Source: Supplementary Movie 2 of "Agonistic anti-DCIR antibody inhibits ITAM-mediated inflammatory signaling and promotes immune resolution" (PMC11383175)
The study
DCIR is an inhibitory receptor found on myeloid cells such as neutrophils and monocytes. The authors make antibodies against human DCIR and test them in cells and in knock-in mice that carry human DCIR (huDCIR), using models of peritonitis and colitis.

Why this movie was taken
It is part of the description of the huDCIR knock-in mouse, before antibody treatments are tested. The distal colon of a live, anaesthetised mouse is imaged by confocal laser endoscopy (Cellvizio) on day 7 of 3% dextran sodium sulfate (DSS) in the drinking water, which induces colitis; a companion movie shows an untreated mouse. Green: AF488-labelled anti-huDCIR antibody (clone 1G3), injected intravenously, marking huDCIR+ cells. Red: AF680 dextran (10 kDa), injected intravenously, marking blood vessels. Single panel, merged colours. Scale bar 20 µm. Frame interval not stated and no clock is printed; whether the probe moves during recording is also not stated.

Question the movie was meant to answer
Is anti-huDCIR signal detectable in the colon of a DSS-treated mouse, and if so, where does it lie relative to the blood vessels?

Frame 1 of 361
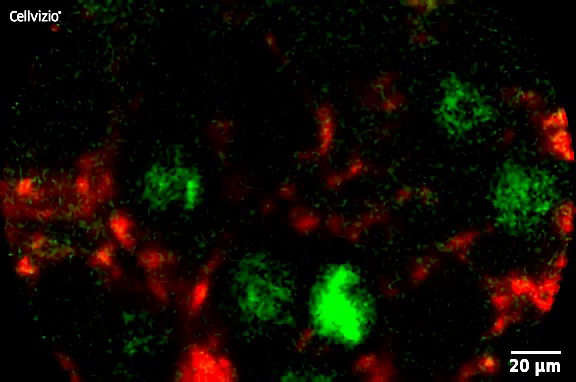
The inflamed colon wall here is a meeting point between blood and tissue. In a healthy mouse colon, capillaries form a honeycomb around the crypts, and in the distal colon one ring can enclose more than two crypts (PMC10272736); the epithelium keeps bacteria in the lumen. DSS damages that barrier, and in DSS colitis generally, neutrophils and monocytes leave the blood and enter the lamina propria. DCIR on these cells carries an inhibitory ITIM motif that can recruit SHP phosphatases (PMC4619019). The movie asks whether intravenous anti-huDCIR, given on days 3 and 6, finds its receptor in this tissue, and where. Labelled cells could therefore have left the blood long before this recording.

At day 7, dextran marks short, broken vessel segments and a few broad pools. The untreated companion shows a nearly continuous mesh with the same tracer, so a thin optical section is unlikely to be the whole explanation; capillary damage, poor filling or differences in exposure and tracer timing remain possible. Anti-huDCIR signal is already present as one intense patch and several fainter, grainy ones, mostly between vessels with little overlap. The patches are about 20–35 µm across, wider than a single neutrophil or monocyte, so each is probably a cluster of cells or a blurred, out-of-focus one. Antibody or autofluorescent material in crypt lumens could look similar. One frame cannot show whether any labelled cell has migrated out of a vessel.

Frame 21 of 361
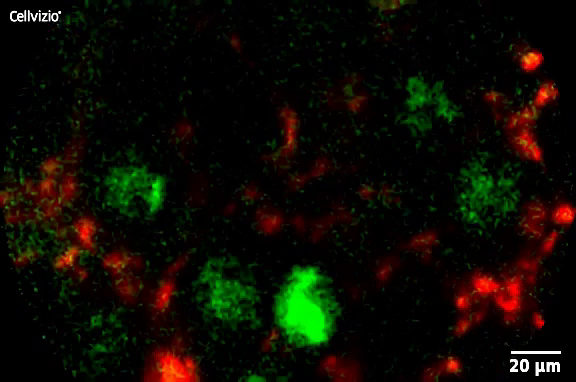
The huDCIR signal stays anchored in the inflamed mucosa, and no labelled cell visibly crawls or leaves a vessel. Patches and vessel segments shift together by about 14 µm, keeping their spacing, so the tissue has slid under the probe, through gut movement, breathing or probe drift. Cells carried in blood would have moved independently of the vessels, so these patches are not free in flow. Slow migration could still go unseen, since the elapsed time is unknown.

The brightest patch keeps a dense, bent core with a dimmer rim, and another keeps a narrow strip along one edge, about 12 by 5 µm. That strip could be a single elongated myeloid cell. The faint patches' grain flickers, so it cannot be read as receptor redistribution.

The slide exposes more capillaries, forming a broken chain beside one patch. Some of the honeycomb may therefore survive. Similar-sized, rounded patches between capillaries also keep crypt-lumen signal plausible.

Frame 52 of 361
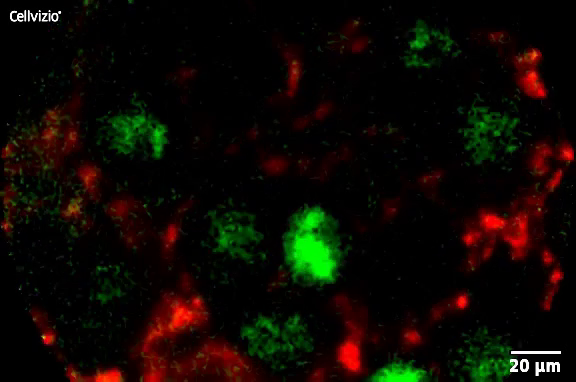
The huDCIR-bearing material still behaves as part of the mucosa: patches and vessels again move together, now about 23 µm, slowly at first and then faster in the last few frames. Neighbouring patches keep their spacing to within a few micrometres, so I see no migration or arrival of cells.

One faint patch is hollow. Its grain flickers, but a dark centre roughly 7 µm wide stays in the same place in the tissue throughout the interval, inside an uneven ring of signal with one brighter lobe. Signal arranged around an unlabelled core would suit huDCIR+ cells or antibody lining a narrow crypt lumen; unlabelled cells or mucus inside a labelled cluster could look alike.

The slide brings three more patches into view, one of them intense. The bright signal is therefore not a single chance cluster. Nearest neighbours mostly lie roughly 30–45 µm apart, often with no detectable vessel between them. Such repetition probably reflects the crypt pattern, with several crypts sharing one capillary ring as known for the distal colon (PMC10272736); without an epithelial marker I can't prove it.

Dextran also marks a broad, curved area newly in view, probably a wider vessel or leaked tracer. The pool shows no measurable spread, so active leakage remains undemonstrated.

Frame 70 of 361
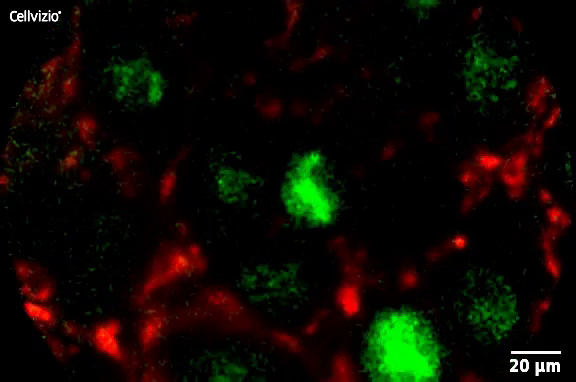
The huDCIR signal still sits in fixed islands framed by vessels, and the mucosa carries both along together by roughly 20–25 µm, briskly at first and then more steadily. Vessels and patches largely keep their neighbours, so I see no cell migrating, arriving or leaving.

The second intense patch is now mostly in view, a filled, rounded body about 30 µm across, close to the faint patches in size. Similar outlines with very different signal suggest one kind of compartment loaded unequally. That could be crypts holding different amounts of antibody or autofluorescent material, or different numbers of huDCIR+ cells. In DSS colitis generally, neutrophils can collect inside crypts as abscesses, but no individual cells are resolved here. Two faint patches look weaker at the end, within their earlier flicker, so receptor loss cannot be inferred.

The broad dextran-marked area now extends as a band curving between patches and tapering toward narrower segments. This favours a widened vessel over leaked tracer, without excluding leakage.

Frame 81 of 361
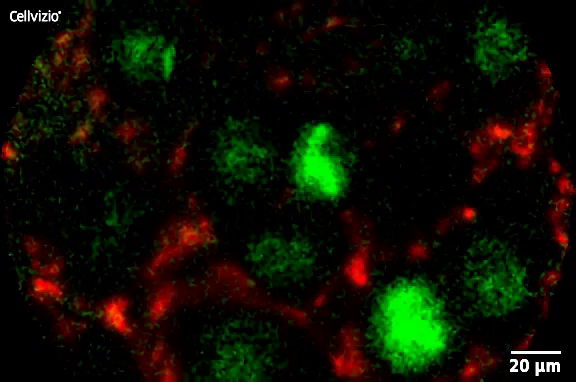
The mucosa nearly comes to rest. Vessels and huDCIR-bearing islands move together by about 12 µm, mostly early, then almost stop, and no labelled body separates from its neighbours. Even in this steadier stretch I see no crawling or vessel exit, although the interval may be too short to show it.

The second intense island is now wholly in view, a filled oval about 28 by 32 µm with dextran-marked segments along parts of its border. Its size and position suit a crypt-sized compartment, but do not tell lumenal material from packed myeloid cells. The narrow strip beside one faint island has persisted since early on, so it is probably a real structure, perhaps one elongated cell.

At the very end every faint island brightens and looks fuller. Speckle roughly doubles over dark tissue and vessels too, so this is probably a gain or display change rather than antibody binding or cell recruitment. It does suggest that the weak islands were larger than they had appeared.

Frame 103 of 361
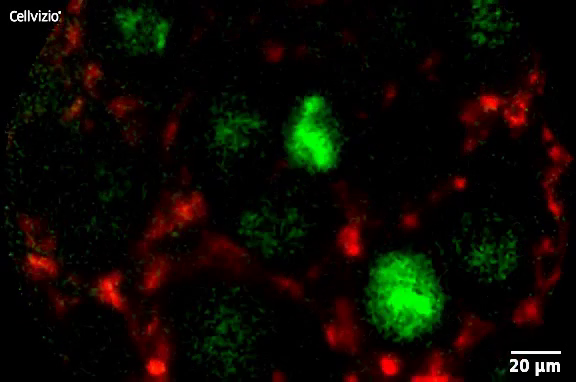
The strongest huDCIR island now looks enclosed by a capillary mesh rather than attached to any one vessel. As the mucosa slides another 11 µm or so, slowly at first and then steadily, dextran-marked vessels appear on its far side and extend a broken ring around it. The ring stays open toward the faint island alongside, with no detectable vessel between the two, so they probably share one mesh; capillary rings in the distal colon are known to enclose more than two crypts (PMC10272736). A dark gap of several micrometres separates signal from vessel along the rest, as unlabelled epithelium around crypt contents would; signal-free stroma could look alike.

The island keeps its outline, but its saturated interior shrinks from about 130 to 90 µm² and resolves into an off-centre core within a grainier body. It is therefore not uniformly filled. The core could be packed myeloid cells or concentrated antibody; its shrinkage may be only focus, field position or signal level, so receptor loss cannot be inferred.

The faint islands brighten and dim together with the background speckle, supporting a gain or display effect. I see no cell migration.

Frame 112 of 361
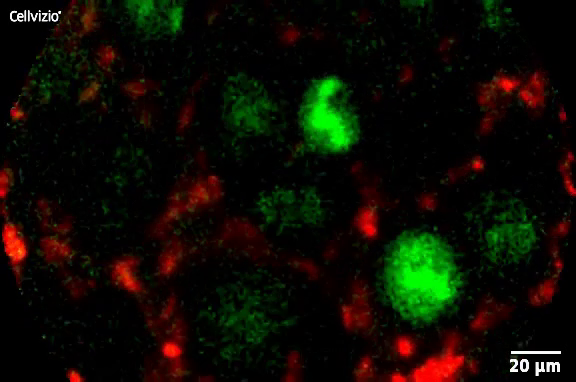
The huDCIR-bearing islands remain fixed parts of the mucosa: they and the vessels move together by another 10 µm or so, quickly at first, then slowly, with a small step at the end. The uneven pace would suit gut movement or breathing, but probe drift could do the same. No labelled cell separates from its island or crosses a vessel.

The strongest island's core widens and narrows from frame to frame without a lasting trend, which supports reading its earlier shrinkage as signal level, not receptor loss. The other intense island keeps its bent core, so its huDCIR signal is stably lopsided, as packed cells or uneven lumenal contents would be.

The slide brings more of a broad dextran-marked area, at least 20 µm wide, into view beside the strongest island. The dark gap persists, so even near this wide vessel or pool the antibody signal and dextran stay in separate compartments. Its border does not visibly spread, so leakage remains unproven.

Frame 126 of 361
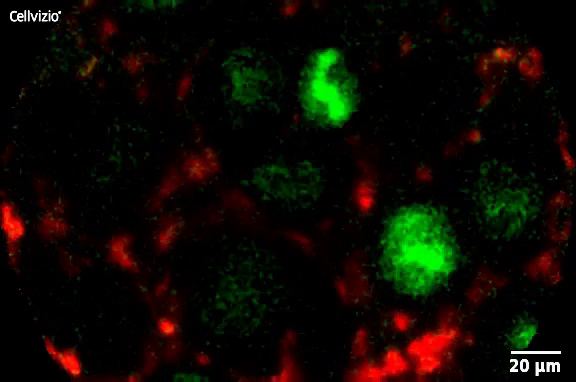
A further huDCIR-bearing body enters view, but it has been carried in rather than migrated. It emerges at the field edge, beyond the strongest island, as the mucosa and its vessels slide together by about 11 µm, slowly at first, then with a quicker step. The visible part is only about 10 by 12 µm. It could be one large or two closely apposed myeloid cells, but the field edge probably cuts it, so it may equally be the margin of another crypt-sized island.

The broad dextran-marked area now shows adjoining bright lobes. That favours crowded or tortuous vessels over one diffuse pool of leaked tracer, without excluding leakage. Elsewhere dextran outlines a ring about 10 µm across with a dark centre, seen repeatedly as the tissue shifts; this is probably a small capillary loop, or plasma around a lodged blood cell.

The faint islands dim and recover within their usual flicker, and the bright cores persist, so receptor loss or cell movement is still not evident.

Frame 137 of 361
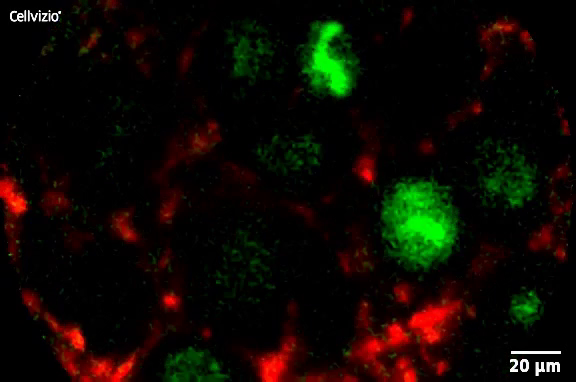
The inflamed mucosa shows huDCIR signal loaded unevenly across its vessel-bounded compartments. As tissue and vessels slide together by another 11 µm or so, fairly steadily, a further island emerges at the field edge, about 25 µm wide and intermediate in brightness. The islands therefore form a graded series rather than only bright and faint classes, as expected if crypts or cell clusters hold different amounts of antibody or different numbers of huDCIR+ cells.

Dextran now also outlines a long, nearly continuous arc of vessels around a space some 40–50 µm across with no clear huDCIR signal. Part of the honeycomb evidently persists, and not every mesh holds an island.

The small body brought in earlier now looks rounded and about 13 µm wide, making it less likely to be the margin of a crypt-sized island, though the field edge is still close. It could be one or two myeloid cells, or a small lumenal slice. It moves with its neighbours, so migration remains unseen.

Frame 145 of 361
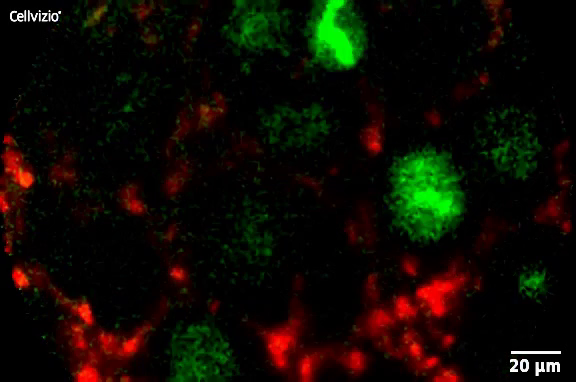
The small huDCIR-bearing body now lies clear of the field edge, so it really is only about 10–13 µm wide. It has no clear dextran-marked vessel within about 20 µm, whereas a myeloid cell fresh from a capillary would probably lie closer. Its position in a vessel-free space fits a narrow crypt lumen, or one or two cells inside one, though dim capillaries may be missed. Its apparent shrinkage at the end is within flicker.

The mucosa slides together by another 11–12 µm, slowly, then faster toward the end, with no island changing neighbours. The intermediate island is now mostly exposed, about 27 µm wide and grainy without a dense core. Vessels flank it and continue as a broken chain toward the broad dextran-marked area, further evidence that the honeycomb persists.

One elongated structure roughly 10 µm long, near the opposite edge, carries both signals and travels with the tissue. It could be a huDCIR+ cell in or against a vessel, or autofluorescence; it is the exception to the general separation.

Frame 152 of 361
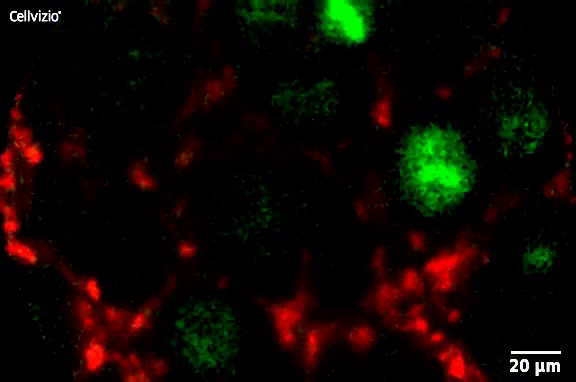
The inflamed mucosa keeps its huDCIR-bearing islands and vessels in fixed register, sliding together by about 11 µm at a fairly even pace, with no cell migrating or arriving. The intermediate island is now exposed whole: a rounded, grainy body about 26 by 30 µm without a dense core. It nearly matches the strongest island in size despite much weaker signal, so compartments of similar, roughly crypt-like size again appear to be unequally loaded, whether with cells or lumenal material.

The broad dextran-marked area keeps its separate lobes, about 5–8 µm across, and its dark gaps, and it continues into another bright segment at the field edge. That stable pattern favours tortuous capillaries over spreading leakage, although macrophages that have taken up dextran could also make such lobes.

huDCIR-channel speckle briefly falls across these vessels, then disappears as the whole field quietens, so this overlap is not evidence of labelled cells inside them. The elongated dual-signal structure has slid out of view, unresolved.

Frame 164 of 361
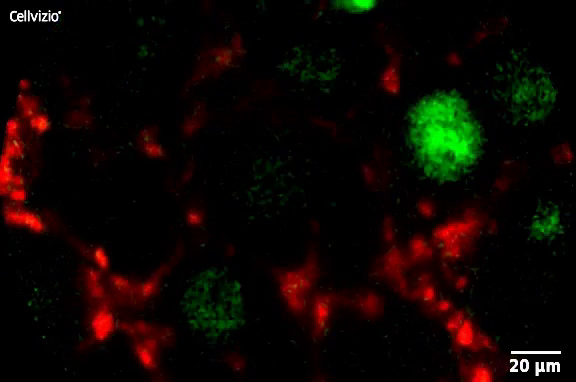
The islands and vessels remain one tissue, sliding together by about 13–14 µm at a fairly even pace with no labelled cell moving between them. What this slide adds is a clearer picture of the architecture: dextran-marked capillaries now form a branched junction with arms running between neighbouring compartments, the kind of node where meshes of the pericryptal honeycomb meet.

The grainy island beside that junction sits between its arms and the next vessel group, with an unlabelled gap of roughly 12–15 µm on both sides. Epithelium could fill a gap of that width, so this tips me somewhat further toward material or cells inside crypt lumens, though unlabelled stroma is not excluded.

The strongest island's core blends into its surroundings by the end, but that stays within its usual fluctuation. The faint islands brighten with the field-wide speckle mid-interval and then fade, again probably signal level rather than binding or receptor loss. The lobed vessel area continues as a chain to the field edge and does not spread.

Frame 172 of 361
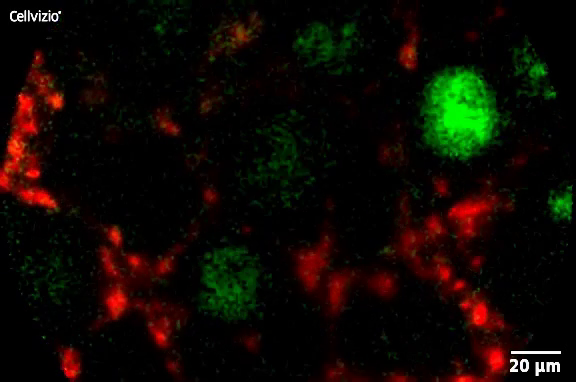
The mucosa's islands and capillaries stay locked together, sliding by about 11 µm in uneven steps with no labelled cell changing position relative to its vessels. At the edge toward which the slide exposes tissue, new dextran-marked segments now nearly close a mesh, about 55 by 35 µm inside, around a space with no clear huDCIR signal. This is a second apparently empty mesh, so honeycomb architecture survives here but signal does not fill every compartment. Such spaces may be crypts without labelled contents, or contents lying outside the optical section.

The strongest island's core, which had faded into its body, stands out again: its saturated area rises from about 40 to 90–130 µm². A change that reverses within a few frames is not receptor loss; focus or field position would do it. Beyond the branched junction, a very faint, grainy island about 25 µm across is better exposed. It strengthens and weakens with the field-wide speckle, so some meshes that look empty may simply fall below detection.

One vessel segment carries huDCIR-channel grain even in quiet frames. The same segment carried little when it lay deeper in the field with brighter dextran, so an edge effect competes with a labelled cell there. The upper intense island leaves only because the tissue carries it out of view.

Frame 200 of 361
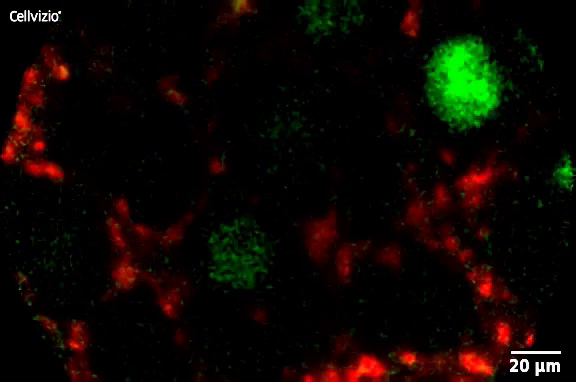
The inflamed mucosa keeps its huDCIR-bearing islands and vessels in register while moving about 12 µm along the main direction of slide, faster early on. Sideways, it drifts 5–6 µm and then swings partly back, which fits breathing or gut movement, though an unsteady probe could do the same. The small huDCIR-bearing body narrows and widens mainly because this swing carries it against the field edge, so this is not a cell changing shape.

Newly exposed bright vessels now close the far side of the larger empty mesh. Intact-looking capillaries therefore surround a space of about 50 by 35 µm without detectable huDCIR signal, so local perfusion alone does not determine loading.

The grainy island proves to be hollow. Beneath its flicker, a dark, off-centre space about 8 µm wide stays fixed in the tissue, inside a ring about three times brighter. That suits labelled cells or antibody around a crypt lumen better than uniform filling, though unlabelled cells or mucus could also leave a hole. The strongest island fills again toward its early brightness as it moves away from the middle of the field, so its earlier dimming was not receptor loss. The very faint central island stays close to detection.

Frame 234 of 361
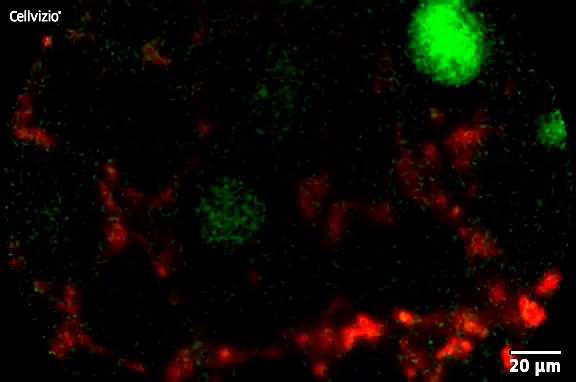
The inflamed mucosa reveals a long, well-filled vascular route as it slides. Newly exposed dextran-marked vessels join those already in view into a nearly continuous chain about 200 µm long, curving beneath several compartments. It is brighter and thicker toward the strongest island's side and thins in the middle, with a small loop among its bright segments. That fits linked pericryptal capillaries or a collecting venule, and shows that tracer still fills vessels here despite DSS. The chain carries no comparably bright huDCIR signal, and the band between it and the grainy island stays unlabelled, so antibody signal again lies away from the vessels.

Tissue moves about 16 µm, creeping at first with slight sideways sway and sliding fastest in the last few frames; islands keep their neighbours, so I see no migration. The small huDCIR body, carried inward, is compact and about 10 by 13 µm, supporting the view that its earlier narrowing was clipping at the field edge. The grainy island and its faint neighbour fill out only when speckle rises, so recruitment is not evident.

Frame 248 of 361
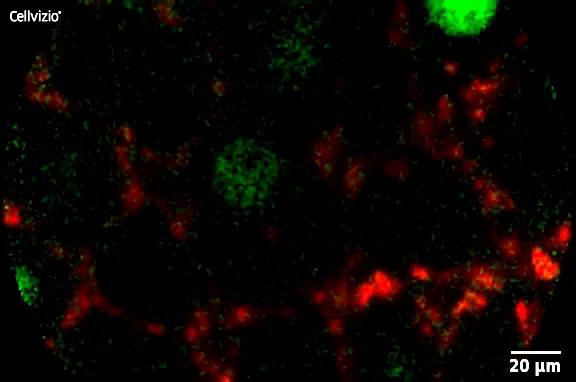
The long vascular chain now looks like a shared wall between neighbouring compartments. As the mucosa slides, more dextran-marked branches appear along its far side, descending at intervals of roughly 50 µm, as expected if linked pericryptal capillaries serve meshes on both sides. This fits the honeycomb better than a single collecting venule.

Beyond the chain, a faint huDCIR patch is emerging between two branches, and at the opposite edge a brighter huDCIR body, at least 9 by 15 µm, comes into view about 20 µm from the nearest clear vessels. Both enter from the field edge with the tissue, so neither shows recruitment, and both repeat the placement between vessels.

The tissue moves about 17 µm, partly sideways, quickly at first and then nearly stopping. That sideways shift carries the small body out at the edge. huDCIR-channel grain over the chain almost vanishes when the field quietens and returns with the background speckle, so it does not reveal labelled cells in these vessels.

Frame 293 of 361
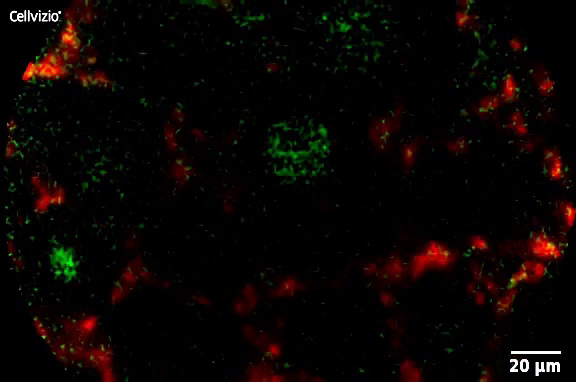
The inflamed mucosa now shows a narrow huDCIR-bearing compartment framed by capillaries. The small body that entered at the field edge is clear of it, about 10 by 15 µm, with dextran-marked vessels on three sides and unlabelled gaps of roughly 14–18 µm. This repeats the grainy island's layout at smaller scale. It fits material or one or two cells in a narrow crypt lumen, though unlabelled stroma could fill the gaps too.

Tissue and islands creep at first, sweep about 24 µm sideways, then swing back about 6 µm. Such a reversal suits breathing or peristalsis, or an unsteady probe, but not cell migration. The sweep brings in bright, broad vessels on the newly exposed side and carries the strongest island away.

One branch of the chain now keeps huDCIR-channel grain in quiet frames, while brighter stretches stay clear. Plain bleed-through is therefore less likely. A huDCIR+ cell at the vessel is possible, but the branch carried little such signal before the sweep brought it close to the field edge, so position probably contributes. The faint patch beyond the chain strengthens with speckle, then almost disappears.

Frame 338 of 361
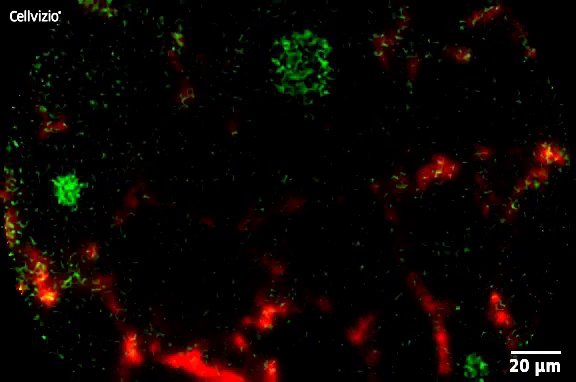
The mucosa exposes another row of compartments beyond the long chain. Branches leaving it now extend into longer vessels, including a very bright segment some 35 µm long and about 10 µm wide, so capillary meshes continue on both sides of this shared wall. Its brightness does not show better perfusion: throughout the movie, vessels are brightest where they enter the field and dim as they cross it. A further huDCIR-bearing body, about 10 µm across, enters between two such vessels, carried in by the tissue rather than recruited.

Tissue slides 27–35 µm, briskly, then with a mid-interval slowdown, then faster again. It travels farther at one side of the field than the other, a slight rotation or stretch, yet the small body keeps its distance to its vessels, so I see no migration. That body and the grainy island end brighter, even with speckle low, while nearby chain vessels fade. Most islands brighten away from the middle of the field, so for the grainy island position explains this better than new binding; for the small body, focus may. The grainy island's dark hollow persists.

The speckled branch keeps huDCIR-channel signal, but overlap also rises on brighter neighbours as the tissue shifts, so a huDCIR+ cell there stays unproven.

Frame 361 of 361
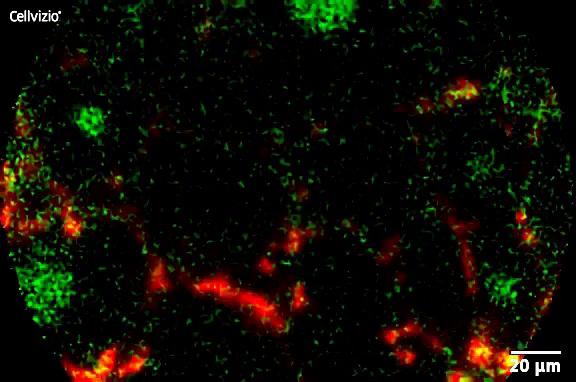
The inflamed mucosa ends the movie with huDCIR-bearing compartments on both sides of the long vascular wall. Beyond it, a new grainy island, at least 22 by 24 µm, has come into view at the field edge, with dextran-marked vessels along one side and newly exposed ones 10–15 µm away on another. The small body carried in last time is now clear of the edge, about 10 µm wide, and also lies between vessels.

Tissue drifts slowly sideways, then slides faster in the last eight frames, about 30 µm overall. Islands and vessels keep their spacing, so I see no recruitment or migration. The body near the opposite edge dims while speckle rises, so its earlier brightening was probably focal or positional. Most vessel overlap rises with speckle; one bright wall segment keeps some in quiet frames, but it carried almost none when first exposed and brighter, so a vessel-associated huDCIR+ cell there is unproven.

Anti-huDCIR signal is thus detectable and mostly extravascular, but this movie alone cannot distinguish myeloid cells from crypt-lumen material, or show what DSS changed.

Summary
In colitis generally, neutrophils and monocytes leave pericryptal capillaries and enter the lamina propria, and DCIR on such cells can dampen their activation. This movie shows where antibody signal lies in that tissue but no cell traffic. No clock is printed, so times are frame numbers.

At frame 1, dextran marks broken capillary segments, and huDCIR-channel signal forms one intense and several faint islands between them. Mucosa, vessels and islands then slide together, about 250 µm in all, exposing new tissue: a second intense island partly ringed by vessels (frame 103), a small body and a grainy island (frame 145), a vascular chain about 200 µm long (frame 234), and further islands beyond it (frame 361). Islands kept their neighbours throughout, so none moved independently like cells in blood. In another study, lamina propria neutrophils in DSS colitis were largely immotile (PMC9802210). At usual Cellvizio rates of 9–50 frames per second (PMC5803490), 361 frames would also last only 7–40 s, too short to see crawling. Brightness followed speckle and place in the field: most islands brightened away from its middle and the strongest recovered after dimming, so binding, recruitment and receptor loss were not shown. Filled capillary meshes remain in this region; dextran leakage was not demonstrated.

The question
Yes for detection and position. Signal in the anti-huDCIR channel is clear in this DSS-treated colon from frame 1, and lies mostly outside dextran-marked vessels, in the spaces they frame. Frames 103 and 145 show this best, with dark gaps between the strongest island and nearby vessels; frame 234 shows a vascular chain with no comparably bright signal. Overlap at a few vessels (frames 145, 293 and 361) is weak or grows toward the field edge, as it also does in the untreated companion.

That companion, which I compared, shows a nearly continuous dextran mesh and no islands. The islands are therefore not ordinary contents of healthy crypts, and vessel labelling here is sparser. It is one mouse each, however; the supplement lists antibody on day 3 for the untreated mouse but days 3 and 6 for this one, and display levels may differ. The supplement calls the signal crypt-infiltrated DCIR+ cells, but without epithelial, cell or isotype labels the movie does not prove that it is cellular or huDCIR-specific, and it cannot show extravasation.

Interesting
1. Similar-sized islands differ greatly in signal, and some vessel-bounded meshes look empty (frames 103, 145, 172). Crypts may hold different numbers of myeloid cells, as in crypt abscesses, or different amounts of antibody or autofluorescent contents. A companion DSS movie with a neutrophil label shows similarly compact bodies, up to about 20–30 µm, which favours cells without proving it. The unevenness is fairly certain; its cause is not. Test with labelled isotype, huDCIR-negative and uninjected DSS mice, then section the same site for EpCAM, Ly6G and CD11b.

2. Islands have stable inner structure. One intense island keeps a dense, bent core (frames 1 to 145), while at least two faint ones keep a dark hollow about 7–8 µm wide (frames 1–52 and 172–338). Labelled cells or antibody around crypt lumens could do this, as could unlabelled cells or mucus. The structure is well supported; its identity is a guess. Neighbouring islands often share one mesh, as expected where distal capillary rings enclose more than two crypts (PMC10272736). Test with z-stacks, EpCAM and a nuclear or Ly6G label.

3. A few vessel segments, and one elongated structure about 10 µm long (frame 145), carry both signals. Adherent huDCIR+ cells, macrophages beside capillaries, bleed-through, autofluorescence or uneven field response could explain this. Confidence is low. Test with single-label controls, CD31 and macrophage labels, and longer recordings from a stabilised probe.

